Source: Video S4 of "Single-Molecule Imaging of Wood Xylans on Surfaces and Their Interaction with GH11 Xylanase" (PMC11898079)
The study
The authors use high-speed atomic force microscopy (HS-AFM) in liquid to image wood xylans adsorbed on surfaces of different charge, and add a xylan-cutting enzyme to see how it acts on them.

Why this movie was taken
It shows individual birchwood xylan (BIX) macromolecules on bare, negatively charged mica with GH11 endoxylanase from Neocallimastix patriciarum (about 11.8 nM) in sodium phosphate buffer, pH 6. There are no cells and no fluorescent labels. Colour is height: dark is low, bright is high (bar 0 to about 5 nm). The enzyme's diameter calculated from its mass is about 3.9 nm; a xylose unit is assumed to be 0.5 nm high. Fast-moving molecules can appear as streaks because the tip scans line by line. Single panel, axes in nm, field about 250 × 250 nm; the printed clock runs from 0 to 151 s.

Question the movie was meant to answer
How do the xylanases behave around individual xylan macromolecules on mica, and do the macromolecules change over time?

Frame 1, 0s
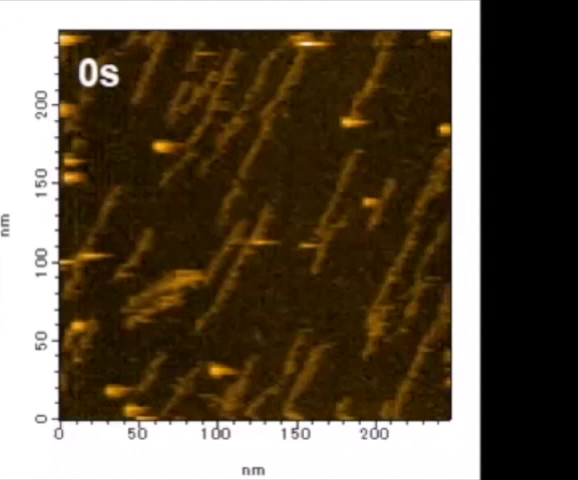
Birchwood xylan is a hardwood glucuronoxylan: a β-1,4-linked xylose backbone carrying occasional acidic 4-O-methylglucuronic acid side groups. GH11 xylanase is a compact endo-acting enzyme; in structural and modelling work on the N. patriciarum enzyme, a long cleft with the catalytic pair in its middle binds up to three xyloses on each side of the bond that is cut (PMC8199483). The experiment asks whether the enzyme finds, stays on or cuts xylans lying on mica, where adsorption may hide part of the backbone and both polymer and surface carry negative charge.

At the start, the xylans lie as low, extended rods, from about 30 nm to over 100 nm long, and nearly all share one direction. Xylan without enzyme also lies aligned in another movie of this study, so the enzyme is not needed for this. The mica lattice is a probable cause, as for amyloid fibrils that follow it (PMC11476711), though flow during deposition could contribute. Some rods lie side by side, and one broader patch seems to be several chains associated together.

The taller compact bodies are probably mostly single xylanases. They stand about 2 nm above the mica against roughly 0.65 nm for the rods, less than the calculated 3.9 nm, perhaps because the tip presses or moves them. Some touch or flank a rod, including one beside a short xylan and one at the end of a longer xylan, while others sit on bare mica. A few streaks about 4 nm high cross rods; these could be moving enzyme or loose chain, since a xylan end streaks to similar height without enzyme. Contact alone does not show catalysis, and a single frame cannot tell original chain ends from cuts.

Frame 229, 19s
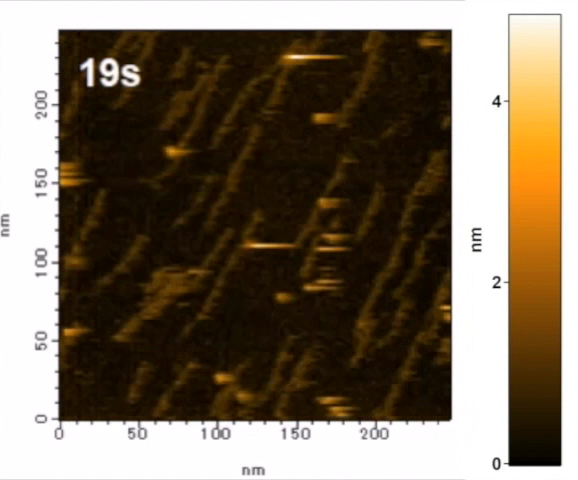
The xylanases split into two behaviours: some linger near particular xylans while others roam. One stays within about 5 nm of the lower end of the same long xylan until about 16 s and then drifts up to about 10 nm from it. Another first wanders beside a xylan to the upper left, then settles against that chain's lower part by about 11 s and holds still. A third stays beside the short xylan until about 18 s, briefly joined by a second enzyme at 6 s. By 19 s, no enzyme remains there, while one sits by the adjacent longer xylan, possibly the same molecule having moved. The smears around that longer xylan suggest rapidly moving enzyme, though not how many molecules. Lingering fits weak, reversible binding, but adhesion to mica could also hold the protein.

Most xylans keep their length and orientation, allowing for a small drift of the whole field, so contact is not producing rapid, obvious shortening. The associated chains rearrange repeatedly, probably because some segments are loosely held. A long xylan shows a gap at 19 s, but one frame cannot distinguish a cut from a displaced or poorly traced segment.

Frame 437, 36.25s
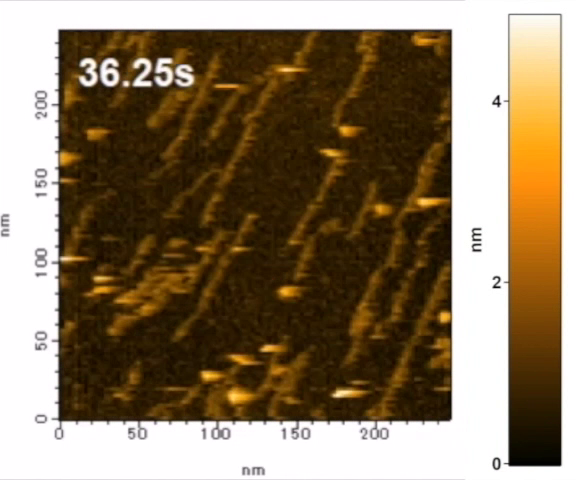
The xylanases keep visiting the xylans, lingering and leaving again, without producing a clear cut. One occupies the lower part of a xylan through 22 s, lies about 15 nm closer to its end at 24.5 s, and is gone at 27.5 s; an enzyme is back nearby at 33.25 s. Another sits near the top of a different xylan from about 25 to 35 s, and that chain still has its full length afterwards. From 27.5 s an enzyme again flanks the short xylan that was vacant at 19 s. Such repeat visits fit weak, reversible binding, perhaps with some sliding, although separate molecules cannot be told apart. Yet one enzyme also holds within about 2 nm on open mica from about 17 to 33 s, so surface adhesion alone can keep the protein in place.

The gap noted at 19 s was not a lasting cut: the long xylan is continuous again from 27.5 s, so the segment was probably displaced or missed by the tip. Another xylan now has a bent upper end, and the associated chains loosen and spread, suggesting that weakly adsorbed segments are mobile. Enzyme contact might encourage this, but thermal motion or tip force could too.

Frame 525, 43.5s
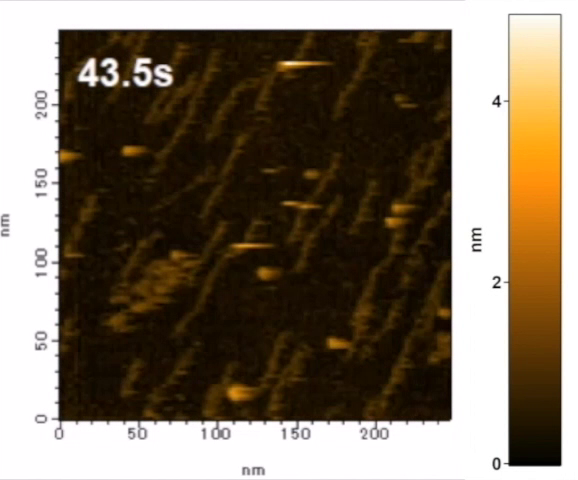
Binding to xylan is only part of why the enzymes linger, because some also stay put on bare mica. The enzyme beside the end of the bent xylan at 36.25 s shifts about 15 nm away by 37.5 s, then barely moves through 43.5 s. Another holds its place on open mica from about 38 s. Surface adhesion could therefore explain some of the lingering seen earlier. Others remain close to xylans: two sit between the short xylan and its longer neighbour from 41.25 s, shifting by roughly 10 nm, as weak, reversible contact would allow.

The xylans flex while their far ends stay in place. The bent upper end straightens, folds again by 40 s and is extended at 43.5 s, so it is probably loosely adsorbed rather than cut. Another xylan becomes kinked where a streak, either moving enzyme or loose chain, has recurred since the first frames. The long xylan, with an enzyme at its mid-length at 40 s, kinks at 41.25 s and from then on is mostly open there, with a gap at 43.5 s. Cutting is possible, but earlier gaps at the same place closed, so local displacement, or two chains that only meet end to end, remains as likely.

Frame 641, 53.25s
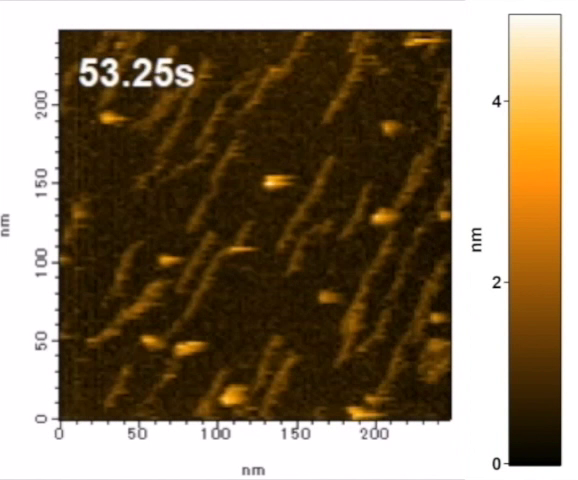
The long central xylan now behaves more like two separate pieces. At 45.25 s its lower part swings its upper end sideways, near an enzyme, while the upper part keeps its direction. The pieces nearly line up as one rod at 48.5 s, then a gap returns and is present in most frames from 50 to 53.25 s. This makes a break more plausible than before. However, the same spot was already traced faintly more often than the rest of the chain before any lasting gap, so two chains that only abut end to end would explain it at least as well, and no cutting event is resolved.

Nearby, a thin oblique strand, loose since the start, shifts and from about 47 s joins the lower end of another xylan, lengthening it by roughly 25 nm through contact rather than growth, probably by re-adsorption. The associated chains keep fluctuating, ending as a narrower, aligned bundle.

Xylanases remain beside this bundle, the short xylan and a lower xylan for most of the interval, without obvious shortening there. The enzyme that held still on open mica has moved by 47 s, so surface adhesion is also reversible.

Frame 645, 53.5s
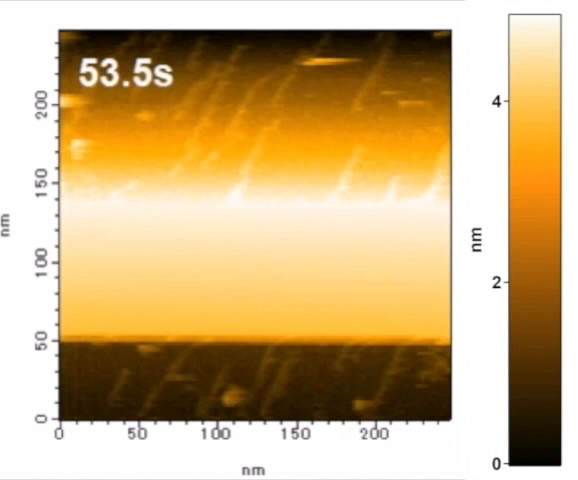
The xylans show no sign of a real transformation here: the abrupt rise in apparent height spans entire scan lines, bare mica included, so it reflects a disturbance of the tip or its height control, not swelling, aggregation or a layer of enzyme. Within the blank band, neither molecule can be followed, so the gap in the long central xylan cannot be checked and missing rods are not evidence of digestion.

Where the surface can still be read, the xylans remain adsorbed in their shared direction. Those below the band keep nearly the same positions, and one xylanase stays between neighbouring chains while another remains near the end of a long xylan. Above it, several recognisable xylans are displaced together by about 20 nm, which fits a shift of the imaged area rather than independent sliding. Positions after this moment should therefore be compared relative to neighbouring chains. Enzyme arrivals or departures in the distorted region cannot be judged reliably.

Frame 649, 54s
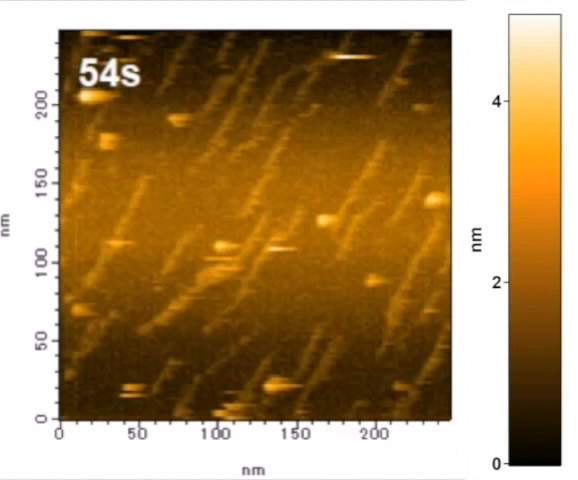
The xylans come through the disturbance without visible loss: the blanked middle of the field again holds individual rods and the associated bundle, all in their shared direction, confirming that the interruption was instrumental rather than digestion. Near the lower edge, chains and the xylanase between them reappear displaced together by about 30 nm, so the imaged area has shifted and that enzyme has kept its place relative to the xylans.

The long central xylan still seems to be in two pieces. What is probably its lower part has its upper end offset sideways from the upper part, as at 45.25 s. This favours separate, independently mobile segments, but still cannot tell a cut from two abutting chains.

One xylanase lies between the short xylan and the bundled chains, and another flanks the lower end of a xylan to the right. A streak crosses the kink in the chain beside the bundle, where one has recurred since the start. It could be a mobile enzyme or a loose piece of the chain itself, because a xylan can streak like this without enzyme. Residual background height makes height comparisons unreliable here.

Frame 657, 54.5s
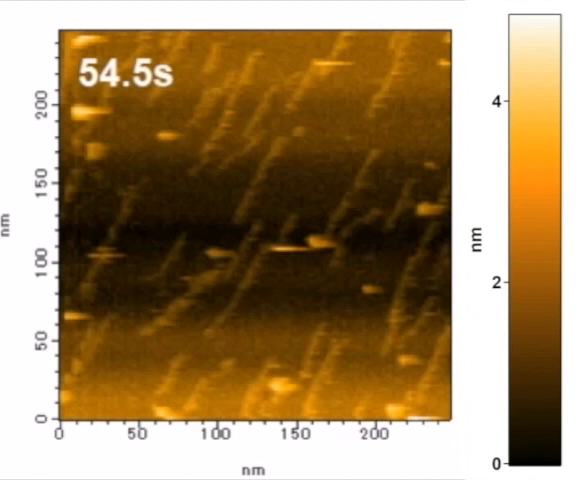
The xylans and most lingering xylanases keep their arrangement over this half second. One enzyme remains between the short xylan and the bundle, and another stays between neighbouring chains near the lower edge. Bands of changing apparent height still cross both mica and molecules, so faint or thin stretches of xylan are not evidence of digestion.

The long central xylan's two parts stay offset sideways by about 10 nm throughout. This supports two separate segments, though their origin remains unresolved.

The enzyme beside the lower end of the xylan to the right shifts slightly past that end, by roughly 5-10 nm relative to the chain, and now lies close to a second xylan. Such a step could be weakly bound enzyme exploring chain ends, diffusion on mica, or a push from the tip. A streak returns beside it, at the kinked chain next to the bundle, whose upper segment looks detached at the bend. A mobile enzyme or a loosely held segment could give that streak, and a loose segment would also explain the gap without cutting.

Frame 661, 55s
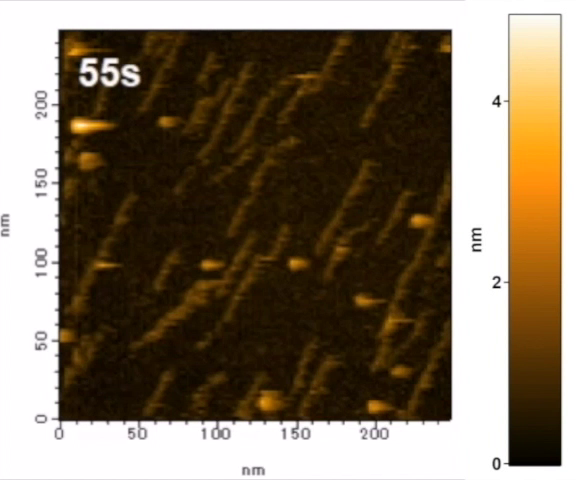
The xylans come through the disturbance intact: with the height background level again, rods that had looked faint or partial are recovered at similar lengths. This supports reading those faint stretches as instrumental rather than digestion.

After allowing for an image shift of nearly 10 nm, most xylanases have stayed put, including the one between the short xylan and the bundle and the one between chains near the lower edge. The enzyme beyond the lower end of the xylan to the right has moved roughly another 10 nm away, onto open mica. It leaves no obvious shortening there, so its contact looks weak and reversible, though the tip could have pushed it.

The kinked chain's upper segment now nearly meets the lower one across a small streak, so the apparent detachment was probably displacement or incomplete tracing rather than a cut. The long central xylan's two parts remain offset sideways, still without showing whether they were once one chain.

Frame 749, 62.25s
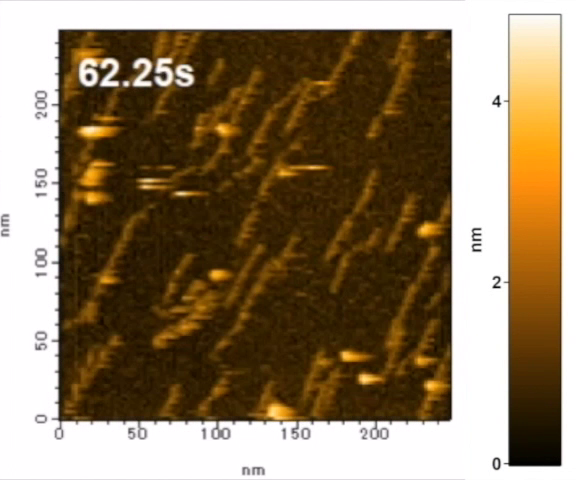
The associated xylans loosen while a xylanase stays at their edge. The chains form a compact band until about 57.5 s, then spread to roughly one and a half times that footprint from about 59 s, as distinguishable strands, with the enzyme beside their upper end throughout. Opening of side-by-side contacts, by thermal motion, the tip or the enzyme, is a likelier reading than cutting, since strands spread without an obvious loss of material. A temporary sideways jump of the imaged area, about 55 nm, is reversed by 61 s, so only relative positions count.

Another xylanase, probably one of two wandering on nearby mica, reaches the upper end of the left-hand long xylan by about 58.5 s, is there at 61 s and has left by 62.25 s. That end then bends sideways but is not clearly shortened, and a second enzyme lower on the same chain leaves it continuous. Streaks between this end and a neighbour's newly bent lower tail suggest mobile enzyme or loose chain. From about 58 s an enzyme also sits among the upper xylans. Visits thus remain reversible, without a resolved cut.

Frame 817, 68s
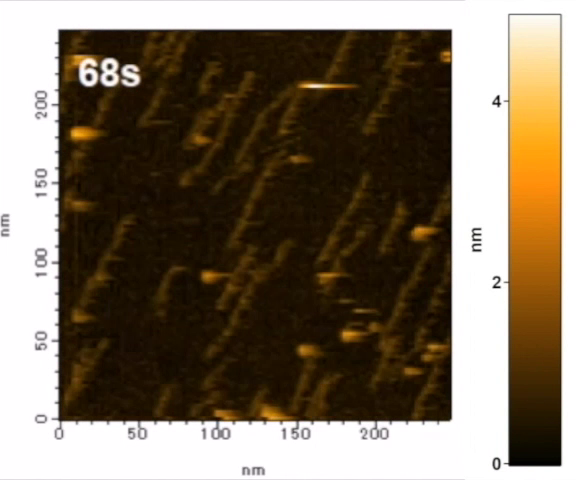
The associated xylans disappear from the mica as a group, the clearest change so far. They are still loosely spread at 63.25 s, then drawn into a smaller cluster at 64.25 s with a second tall body, probably a xylanase, at their lower edge since 64 s. At 64.5 s, a quarter of a second later, the cluster is gone and that body has left its place; the cluster stays gone through 68 s. One straight rod at its right flank remains, still aligned. Detachment is the likeliest cause, since chains held mostly to each other could lift off together, perhaps helped by the tip. Enzymatic loosening could have contributed, but the group had covered about as much mica at 64 s as at the start, so no progressive shortening is visible.

The xylanase at their upper end stays within about 10 nm of its place, now on nearly bare mica. That weakens the earlier reading of its lingering as xylan binding and favours surface adhesion.

The neighbouring short xylan remains but curls, first at its lower end, then its upper. A long xylan offsets mid-length at 66 s and is continuous by 67 s, again flexing without lasting scission. The enzyme among the upper xylans shifts roughly 10-15 nm but stays close to them.

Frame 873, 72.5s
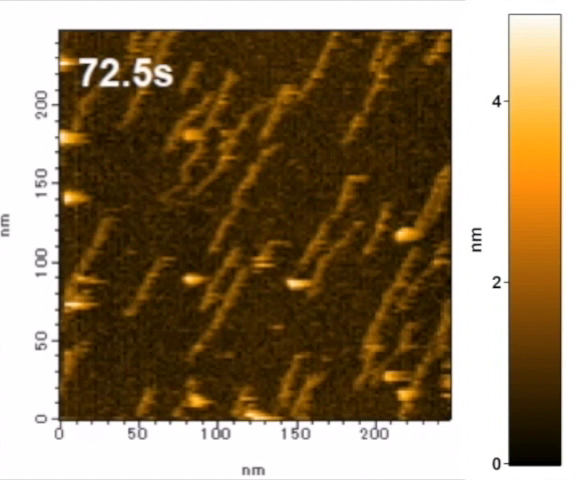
The xylans flex and recover while xylanases come and go, again without a lasting cut. The short xylan that had curled straightens by 68.5 s and stays extended, so the curling was reversible bending rather than degradation. The left-hand long xylan likewise bends at its upper end and straightens by 72 s.

Among the upper xylans, one enzyme stays on or beside the chains throughout. A second tall body, probably another xylanase, occupies a chain's lower end at 70.25-71 s and has left by 72 s, without obvious shortening; the chains there then kink, a sign of loose adsorption. Where two xylans nearly meet, a body about 4 nm high, in place for much of the movie so far, flickers in and out between frames; it is taller than the roaming enzymes and could be enzyme or a loose loop of xylan. An enzyme leaves a short chain's tip by 69.5 s with that chain still present.

The xylanase beside the vanished bundle keeps its place relative to neighbouring chains, again favouring surface adhesion. The xylans' greater apparent height is not swelling, because the mica background rises too.

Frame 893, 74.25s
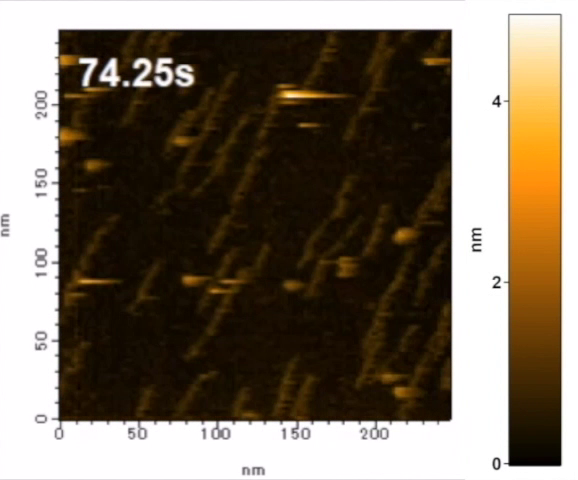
Xylanases keep making brief visits to the xylans, and the chains again outlast them. One enzyme sits at the upper end of the left-hand long xylan from 73 to 73.5 s. Only a nearby streak remains at 74 s, and by 74.25 s the enzyme is gone with the chain end still there. Near the lower edge another leaves a chain that stays extended, so these contacts look reversible rather than visibly cutting.

The tall body where two xylans nearly meet, absent at 73 s, shows again from 73.25 s. Just below it, two offset segments, probably the long central xylan's two parts, align into one continuous rod by 74 s. The lower part had kinked beside a tall body at 73 s. Loosely adsorbed ends realigning by thermal motion is the simplest explanation; the frames cannot show rejoining, and enzyme need not have caused it.

An enzyme at the left edge probably moved about 20 nm across mica, then held still. The xylans' later dimming accompanies a lower background, so it is not thinning.

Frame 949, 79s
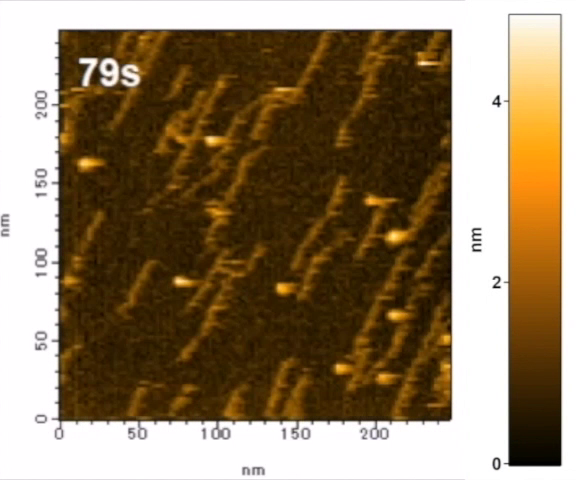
The long central xylan keeps behaving as two separate, loosely held segments. The continuous rod of 74.25 s opens mid-length by 75 s, aligns again at 77.25 s and is split once more at 79 s, when the lower part's upper end bends away and a tall, smeared body lies on a kink lower down. The earlier realignment was therefore contact, not stable rejoining. Reversible opening is more easily explained by thermal motion or the tip than by a new cut, but enzyme at the kink could contribute.

Among the neighbouring upper xylans, one or two xylanases shift 10-20 nm between frames without leaving the group, as weakly bound enzymes hopping between chains might. Near the lower edge, what is probably one enzyme passes below a long xylan's end between 76 and 78.25 s and settles on its other flank; the chain is distorted at 77.25 s but recovers. Others hold still, including one on open mica, so adhesion still competes with xylan binding.

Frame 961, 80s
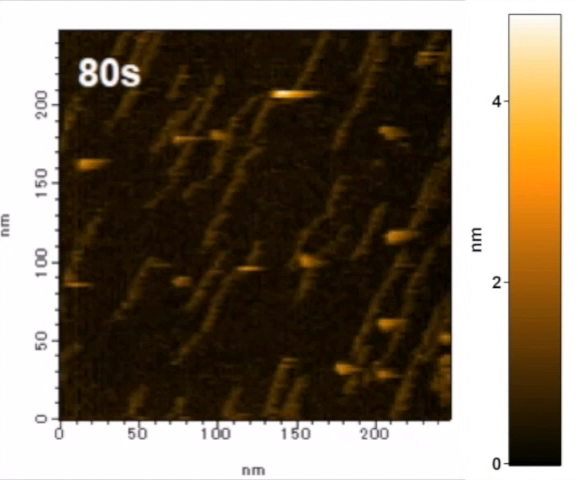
The xylans recover quickly from bends while the xylanases hop between them. The kink in the lower part of the long central xylan disappears with its tall smeared body by 79.25 s, leaving a rod that stays continuous through 80 s while its upper end still flexes. That kink was therefore reversible bending rather than a cut, though whether an enzyme caused it remains open.

A xylanase beside the lower end of a neighbouring pair of xylans shifts about 13 nm along them by 79.5 s, then roughly 15 nm onto them by 80 s. The chain beneath looks faint above the contact, which could be displacement or poor tracing as easily as cleavage. Another enzyme, between two long xylans, moves about 13 nm along them and mostly back, more like diffusion than directed sliding. One leaves a short xylan's upper end, and that chain remains. The two bodies among the upper xylans stay within their group, consistent with weak binding or surface adhesion.

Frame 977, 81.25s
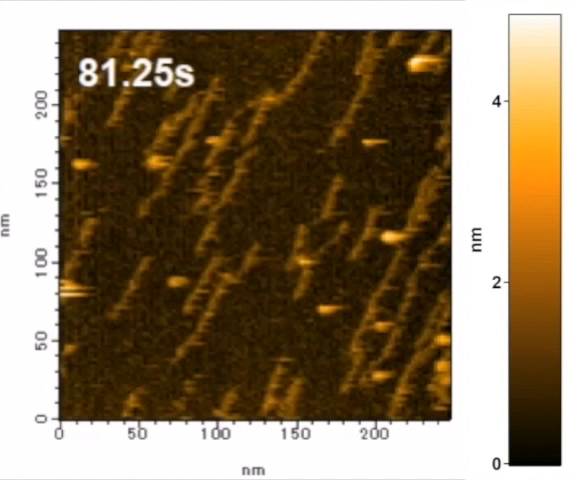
A xylanase shifts between neighbouring xylans while another holds on to a chain pair, fitting short, reversible contacts rather than sustained digestion. Among the upper xylans, one enzyme holds its place, while the other stays near one chain until 80.5 s, then steps about 12 nm by 81 s and lies about 20 nm away, at the lower end of the next chain, at 81.25 s.

The enzyme that moved onto the neighbouring pair at 80 s is still there through 81.25 s, shifting by only a few nanometres. The body seen on bare mica nearby by 81 s is a different one, since both are present together. The stretch of chain that looked faint at 80 s is traced again by 80.25 s, so it was probably displaced or poorly traced, not cleaved.

Beside this lingering enzyme the pair opens by 81.25 s: the longer xylan breaks visually into an upper and a lower piece, and its neighbour stands off as an oblique strand. The two rods have been distinguishable since the first frames, so neighbouring chains coming apart under the enzyme or the tip is a likelier reading than cutting. Another long xylan's mid-length gap appears only at 81.25 s, too briefly to call scission.

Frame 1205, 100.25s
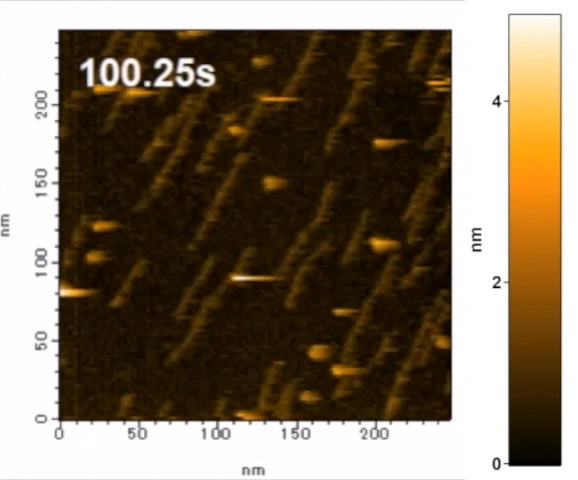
A loosely held strand leaves one of the upper xylans, which looks shorter as a result but has not been cut back. The strand that had docked under this xylan at about 47 s separates again by 87.75 s, lies below it as a thin oblique piece until about 97.25 s, and is gone by 98 s. The xylan's lower end is then where it was before the strand joined, so detachment of an abutting chain explains the change without hydrolysis. The enzyme settles on the xylan's upper part by about 83 s, away from where the strand parted.

The neighbouring long xylan closes its 81.25 s gap and is continuous by 100.25 s, ruling out lasting scission there. A xylanase beside its upper part creeps about 10-15 nm onto mica, suggesting slow surface diffusion. The pieces seen mid-field at 81.25 s return to two neighbouring rods within a second or two, as the enzyme between them moves off toward the short xylan, so they were separate chains rather than digestion products. The enzyme that had outlasted the vanished bundle finally shifts about 12 nm and has left its place by 90 s, so even that long adhesion was reversible. Streaks keep recurring at another xylan's kinked upper part, from moving enzyme or loose chain, without removing its tip.

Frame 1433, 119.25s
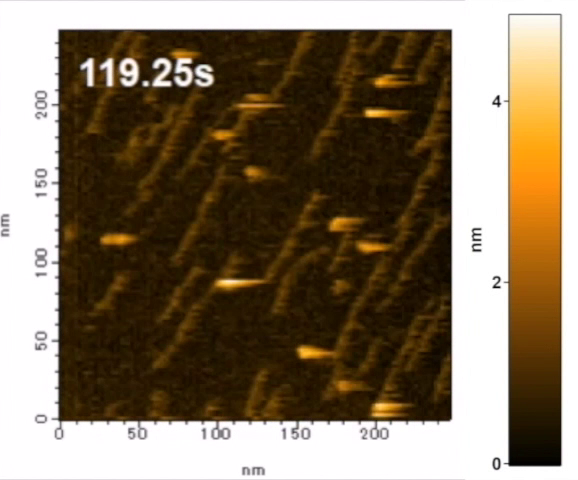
The xylans persist while one xylanase stays in contact throughout, so lengthy apparent binding does not bring visible digestion here. The enzyme on the upper xylan that shed its loose strand keeps its place relative to the chain, whose lower end does not recede. An unproductive contact, or substrate masked by the mica, would fit. However, another enzyme keeps within about 10 nm of one spot on nearby bare mica for most of this interval, and a third stays just as long beside a lower xylan, so such persistence need not mean xylan binding.

Below it, a long xylan's upper end bends toward a nearby xylanase at 103.25 and 116 s, straightening after each approach. This could be transient binding of a loose end, though thermal motion or the tip could produce it. Another chain to the upper left broadens by 113 s and looks looped by 116 s, probably through partial loosening from mica.

The tall body where two upper xylans meet is now present in nearly every frame. At about 4 nm it stands higher than the roaming enzymes, so it may be more than one enzyme or a raised loop of chain. Another body reappears at a lower xylan's tip by 119.25 s, without removing that tip. Enzymes also gather and disperse on open mica, so surface adhesion still competes with xylan binding.

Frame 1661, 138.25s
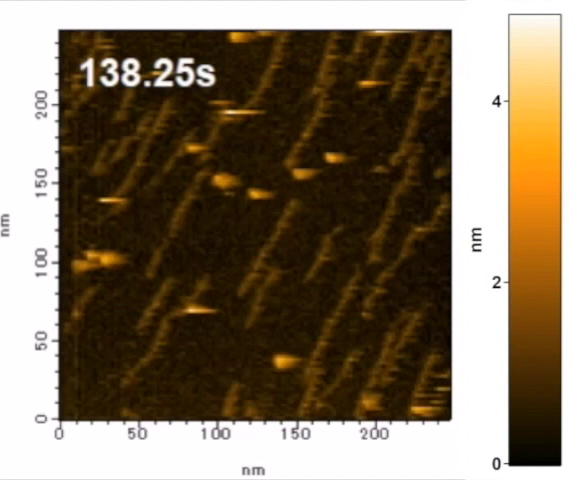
The xylanases keep their contacts without visibly degrading the xylans, and some now gather away from them. The enzyme on the upper xylan remains there with that chain's lower end in place, while the tall body, possibly enzyme, stays where two upper xylans meet; the chains beneath both persist. At the left edge, a lone enzyme on mica is joined by others, forming a touching cluster by 138.25 s. Surface adhesion, perhaps with protein-protein contact, explains this better than xylan binding.

The xylans still yield and recover. The long chain below the upper group splits at mid-length at 122.75 s but is continuous within about a second, so that gap was not lasting scission. Its left-hand neighbour swings its lower tail sideways at 128.75 s, then realigns before an enzyme appears near that end. The upper-left looped material, still looped at 128.75 s, ends as nearly parallel strands, which suggests loosely held, possibly overlapping chains rather than digestion.

